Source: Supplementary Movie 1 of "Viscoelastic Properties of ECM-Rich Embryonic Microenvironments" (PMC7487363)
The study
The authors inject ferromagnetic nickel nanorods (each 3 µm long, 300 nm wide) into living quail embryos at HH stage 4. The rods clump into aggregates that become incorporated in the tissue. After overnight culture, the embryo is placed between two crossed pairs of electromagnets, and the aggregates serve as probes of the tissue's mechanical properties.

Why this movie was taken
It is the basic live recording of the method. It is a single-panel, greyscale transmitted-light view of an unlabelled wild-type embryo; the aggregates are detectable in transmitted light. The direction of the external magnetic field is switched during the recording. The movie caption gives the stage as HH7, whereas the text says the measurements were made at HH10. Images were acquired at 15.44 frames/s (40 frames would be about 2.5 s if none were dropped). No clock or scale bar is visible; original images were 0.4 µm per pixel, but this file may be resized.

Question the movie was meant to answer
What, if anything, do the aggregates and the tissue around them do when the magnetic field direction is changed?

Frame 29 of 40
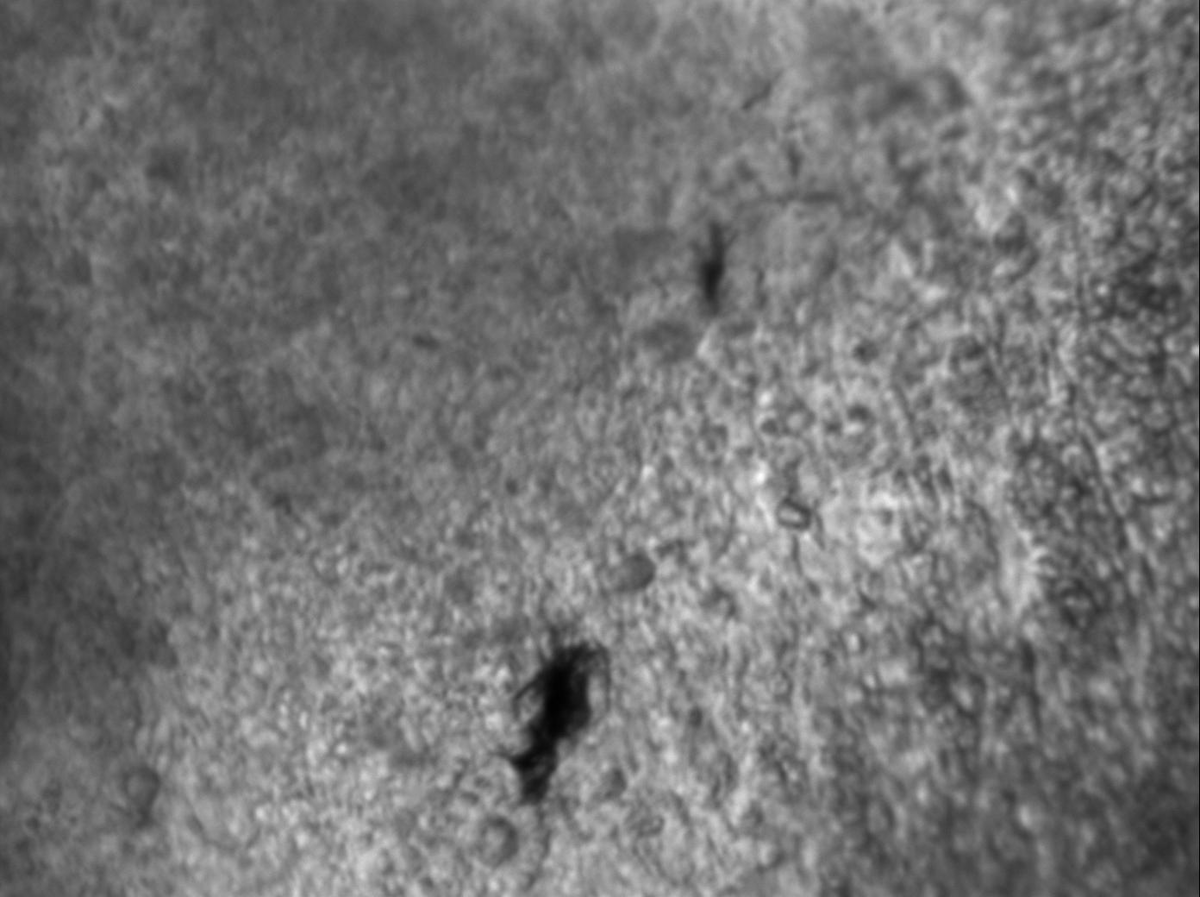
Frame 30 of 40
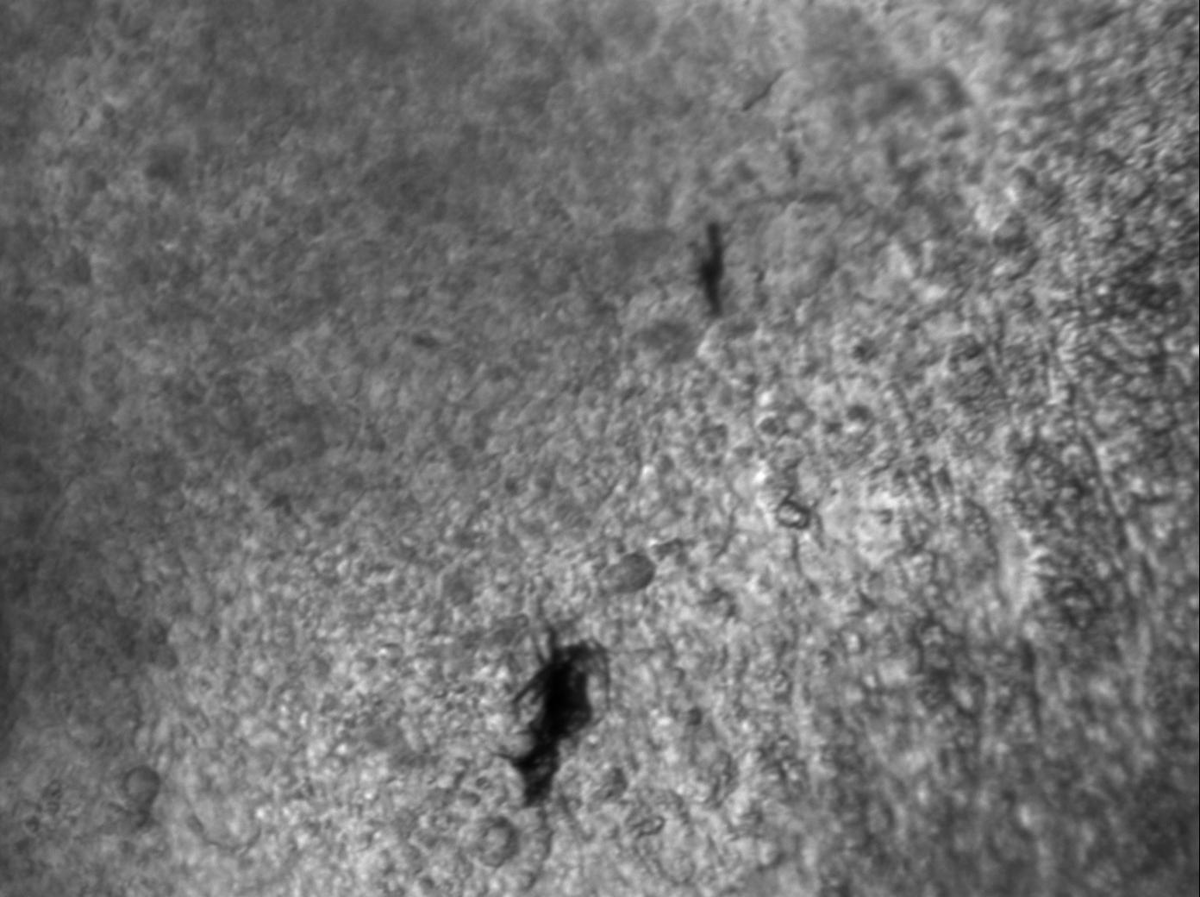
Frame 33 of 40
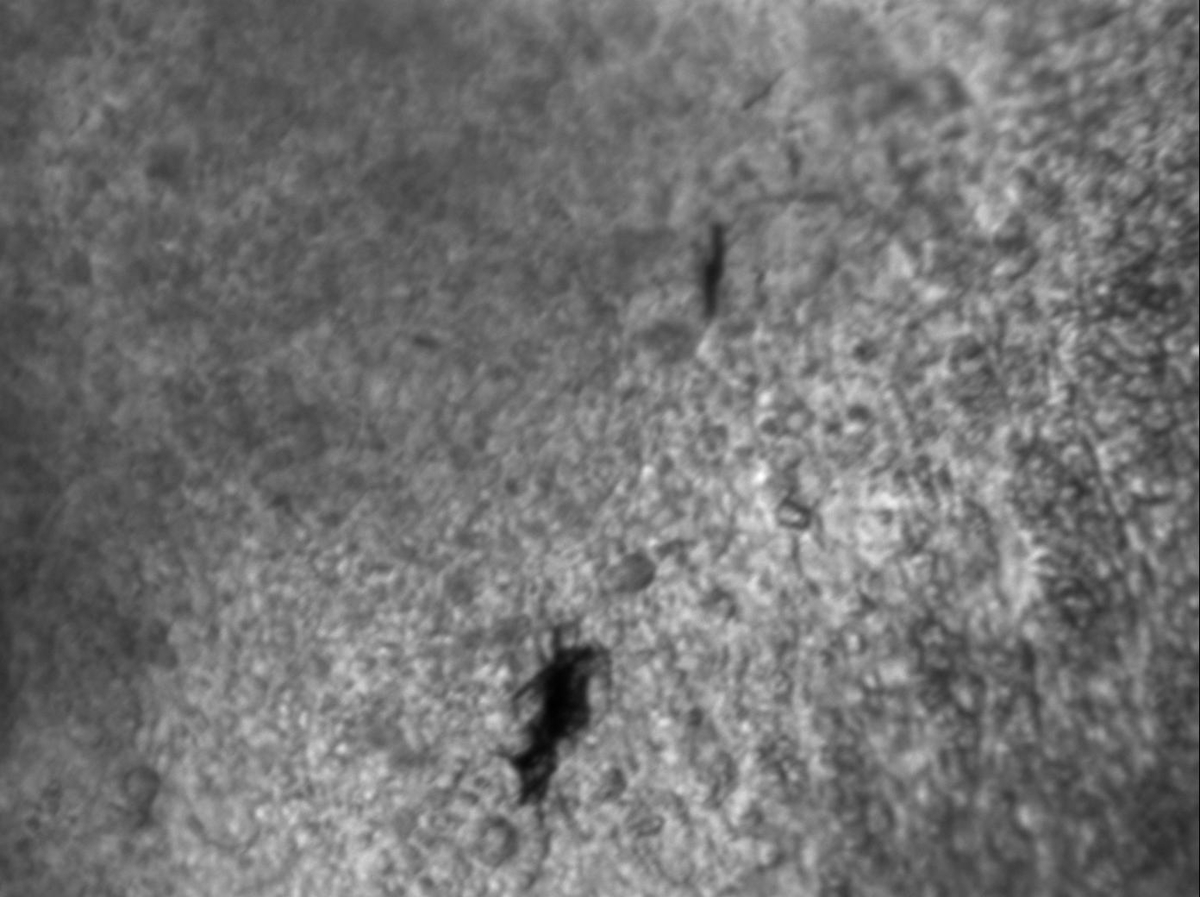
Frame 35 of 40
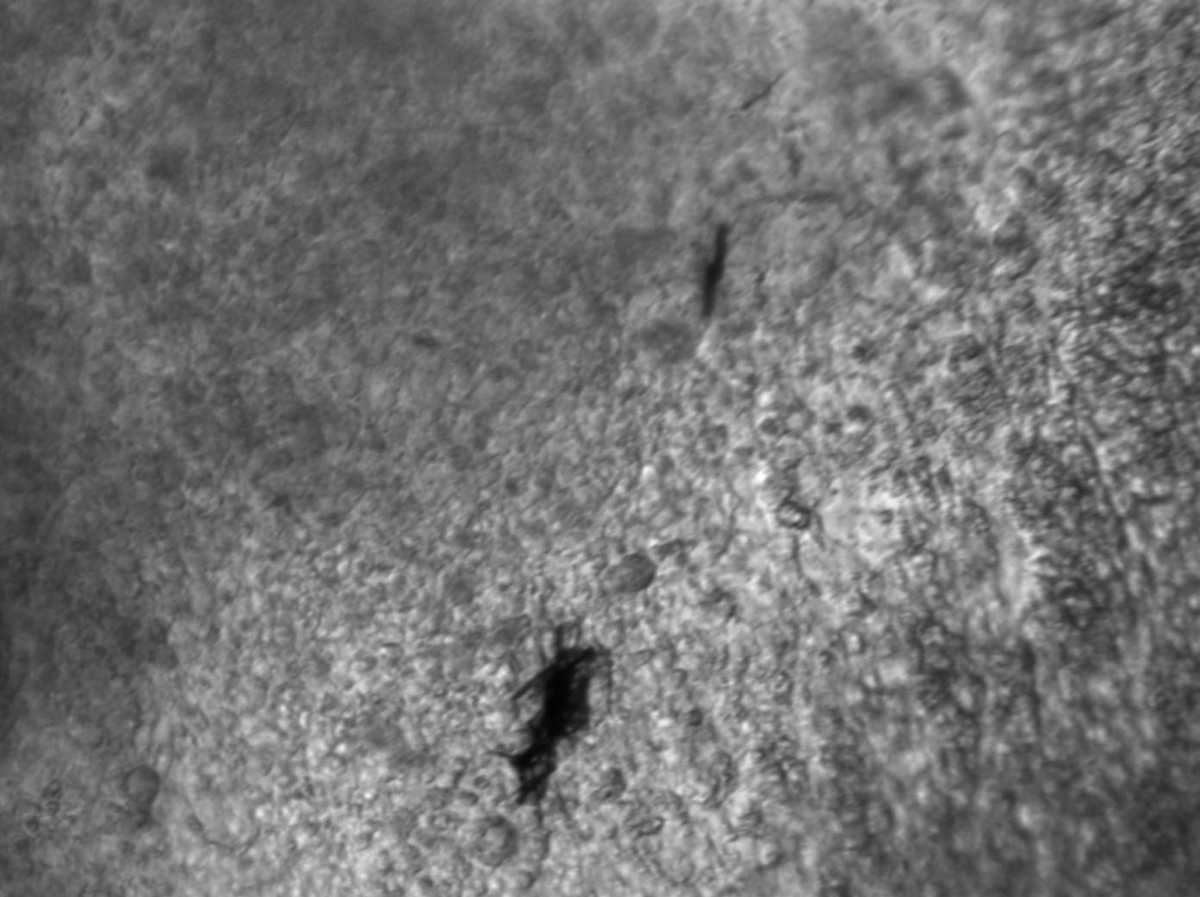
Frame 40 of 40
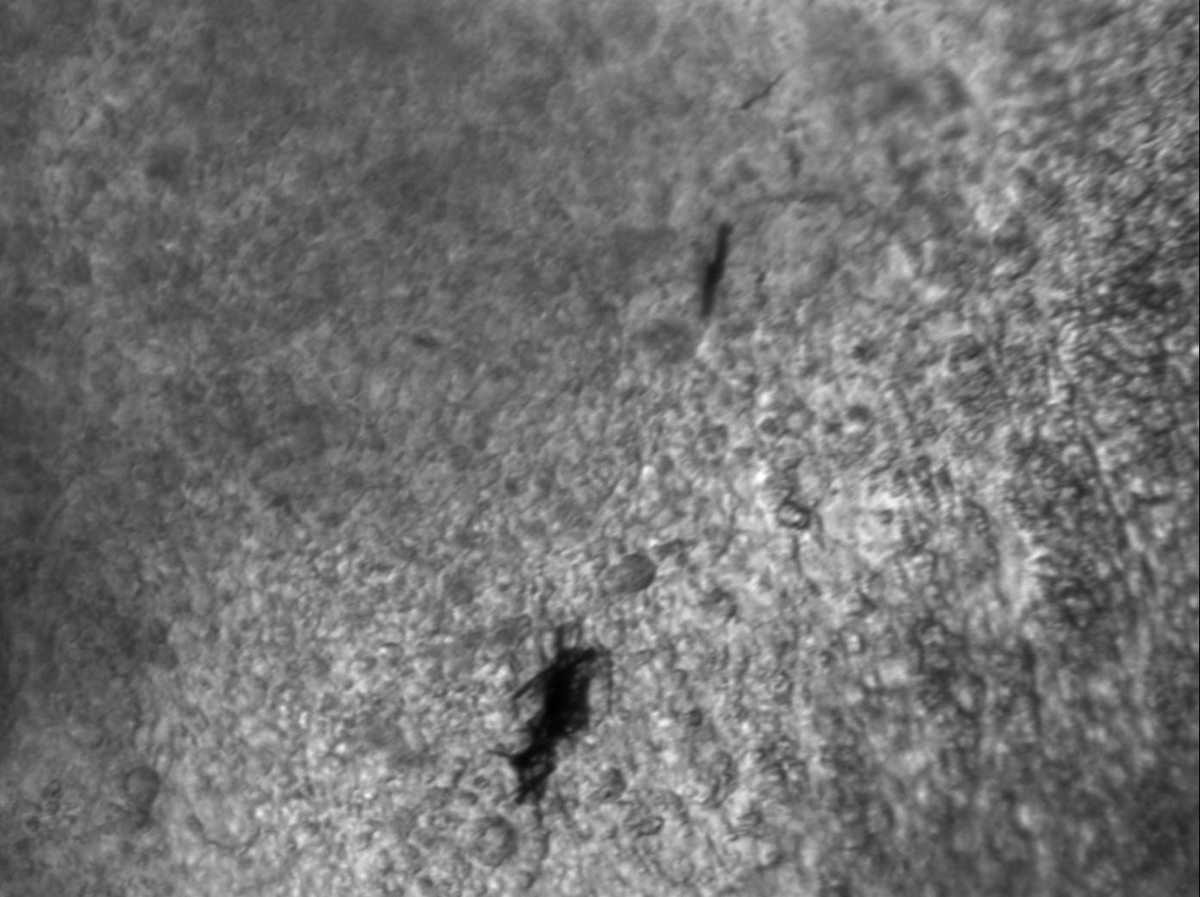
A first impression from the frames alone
Incomplete recovery after the last counterclockwise load, shared by both aggregates and the tissue. Seen: after frame 33 no fifth turn comes. Both aggregates return slowly and stop short of their frame 1-3 poses, by about 5-6° (slender) and about 1° (large) according to the notes. Cells beside the large aggregate recover only about four fifths of their shift. The slender aggregate recovers roughly three quarters of its turn and the large one somewhat more, so the fractions are similar. Inference: because the cells share the offset, simple slip of the large aggregate in its pocket does not explain it. Candidates are a slow relaxation mode of matrix and cytoskeleton beyond the 0.1-0.2 s mode, small plastic strain, or a weak residual torque from magnetised electromagnet cores or altered nickel magnetisation. The last candidate is not biological and is not excluded.

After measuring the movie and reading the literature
Tissue springs back incompletely within about two seconds
In one quail embryo, three clumps of magnetic rods, and the tissue around the largest, spring back most of the way after the last magnetic twist but are still slightly turned when the short movie stops; the paper plots such slow recovery and reads it as viscoelastic relaxation.

The cause of this offset could not be tested: no supplied movie is longer, ends on the other load, or omits the load, and no field reading after switch-off is shown. What can be said is what is seen, in one embryo.

After the last field ends, 3 of 3 aggregates swing back but stop short of their starting pose. The slender one recovers 72% (20.7° at rest, -0.4° loaded, 15.1° at frame 40), the large one 81% (21.7, 14.1, 20.3°), and a third small rod about 69% (56, 46, 53°). Movie 2, the ECM recording of the same embryo, repeats it for its one aggregate, about 23-24° before and 18° after. Around the large aggregate, 51 of 51 tissue patches keep an offset, with residual fraction 0.19 (0.15-0.27), matching the aggregate's 0.19; none of 82 control rings reaches it. So slip of that aggregate is not needed, as the reader argued. Around the slender aggregate the tissue is too noisy to decide (0.25, interval -0.01 to 0.49), so 'shared by tissue' holds for 1 of 2.

The likeliest explanation is ordinary slow viscoelastic recovery in a short window (about 65%). The slender aggregate is still moving at the end, and loading was biased counterclockwise, with end points creeping further each cycle. Models trained only on the loaded frames show that long-tailed creep foresees about two thirds of the tissue offset and half or more of the large aggregate's; one exponential foresees none. Both movies start from similar poses and end about 5° short, so the offset probably heals between them (inference).

Several results go against this. Every model trained on frames 1-32 under-predicts the slender offset. The large aggregate is nearly flat by frame 40. A residual field fits well, and best for the slender aggregate, with 5-32% of full torque; soft-magnetic cores and a field-voltage line through zero make it less likely but do not exclude it. Permanent strain is also open.

The source paper shows the behaviour. Fig. 4B plots recovery tails near -1° at about four seconds, with the last reaching zero, and Fig. 3B appears to be a kymograph of this run. The text fits 1.3 s with a free asymptote and concludes that the stress-free state did not change. Figures 1-4 and the supplement contain no test of the residual. Incomplete relaxation after magnetic loading is known in Drosophila embryos (PMC6509404).

Fig. 3B's 1 s switching implies about 4 frames/s, so the window is about two seconds, little more than one published relaxation time. Incomplete recovery is therefore expected; what is left is whether a much longer tail exists, and eight frames of one embryo cannot say.

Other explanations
1. Residual field (cores, or slow current decay). About 12%. For: adding it improves the single-exponential fit (AIC slender -9.2 versus 3.5, large -101.1 versus -94.2, tissue -180.4 versus -174.4), it gives the best slender fit of all, and two modes plus it is best for the large (-111.9); all three rods are displaced toward the last load. Needed size 13-32% of full torque in one-mode fits, 5-27% in two-mode fits. Against: soft-magnetic alloy 79 cores (low remanence is established knowledge); Fig. 1C's field-voltage line extrapolates to zero, though probably measured on rising voltage; Fig. 4B tails relax. Not excluded. Altered nickel magnetisation alone gives no torque without a field.
2. True plastic strain. About 12%. For: large-aggregate endpoint near-flat; a two-mode fit with slow time at its upper bound improves it (AIC -105.8 versus -94.2). Against: start poses of the two movies, last Fig. 4B tail reaching 0°.
3. Slip, tilt or rearrangement of the slender aggregate as an ADDED part of its offset (about 30%). For: it goes fuzzy and its dark area grows 15-20% under counterclockwise load; its offset is under-predicted. Against or neutral: its nearby tissue is too noisy to show a mismatch (interval -0.01 to 0.49 includes the aggregate's 0.28). For the large aggregate slip is not needed: aggregate and tissue keep the same fraction (0.19 and 0.19).
4. Growth, drift, tracking error. Under 5%: control rings. A slow rotation local to the aggregates, independent of load, would look like the drift model; only three still frames precede loading.

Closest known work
Nearest in data: PMC7487363 (source, opened): same recovery, probably same embryo; one 1.3 s time, residual offset plotted but not discussed.
Nearest elsewhere: PMC6509404 (opened in passages): Drosophila cellularizing epithelium; a long-time viscous element was needed for 'incomplete relaxation of the bead after application of the force', plasticity about 100 s. Same: incomplete recovery after magnetic force in living embryo tissue. Differs: fly, bead pulling, 65 s load.
PMC3011006 (opened in passages): Xenopus, power-law creep in suction and release; minutes, aspiration.
PMC8144563 (opened in passages): magnetic beads on cells; slow continuous relaxation expected after force.
PMC5037370: abstract only, viscoplastic collagen/fibrin matrix.
Left as new: only the recovery fractions and the failure of one short relaxation time to predict them, in one embryo.

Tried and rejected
- WITHDRAWN: my earlier claim that tissue near the slender aggregate recovers better (94%) than the aggregate, and its use against a residual field. Bootstrap intervals are too wide.
- Zener model with tau fixed at 5.4 frames (published 1.3 s): worse for the aggregates (slender rms 1.69° versus 0.86° free, large 0.27° versus 0.20°), but equal for tissue (0.06° both); rests on the inferred frame rate.
- Power law over all frames: poor for slender (AIC 45), good for tissue.
- Choosing slow versus plastic from frames 33-40: the asymptote depends on start frame and tau, so undecidable.
- Rings at 150-280 px (68-72% recovered): set aside because the frame edge cuts them and motion is near drift.
- First Movie 2 fit too noisy; redone, with a control on Movie 1. First search for the third rod hit the wrong speck; corrected in a check.
- The reader's 0.1-0.2 s fast time assumes 15.44 frames/s; Fig. 3B suggests a file about fourfold sparser.
- Checks failed and were redone; Fig. 4B could not be digitised.

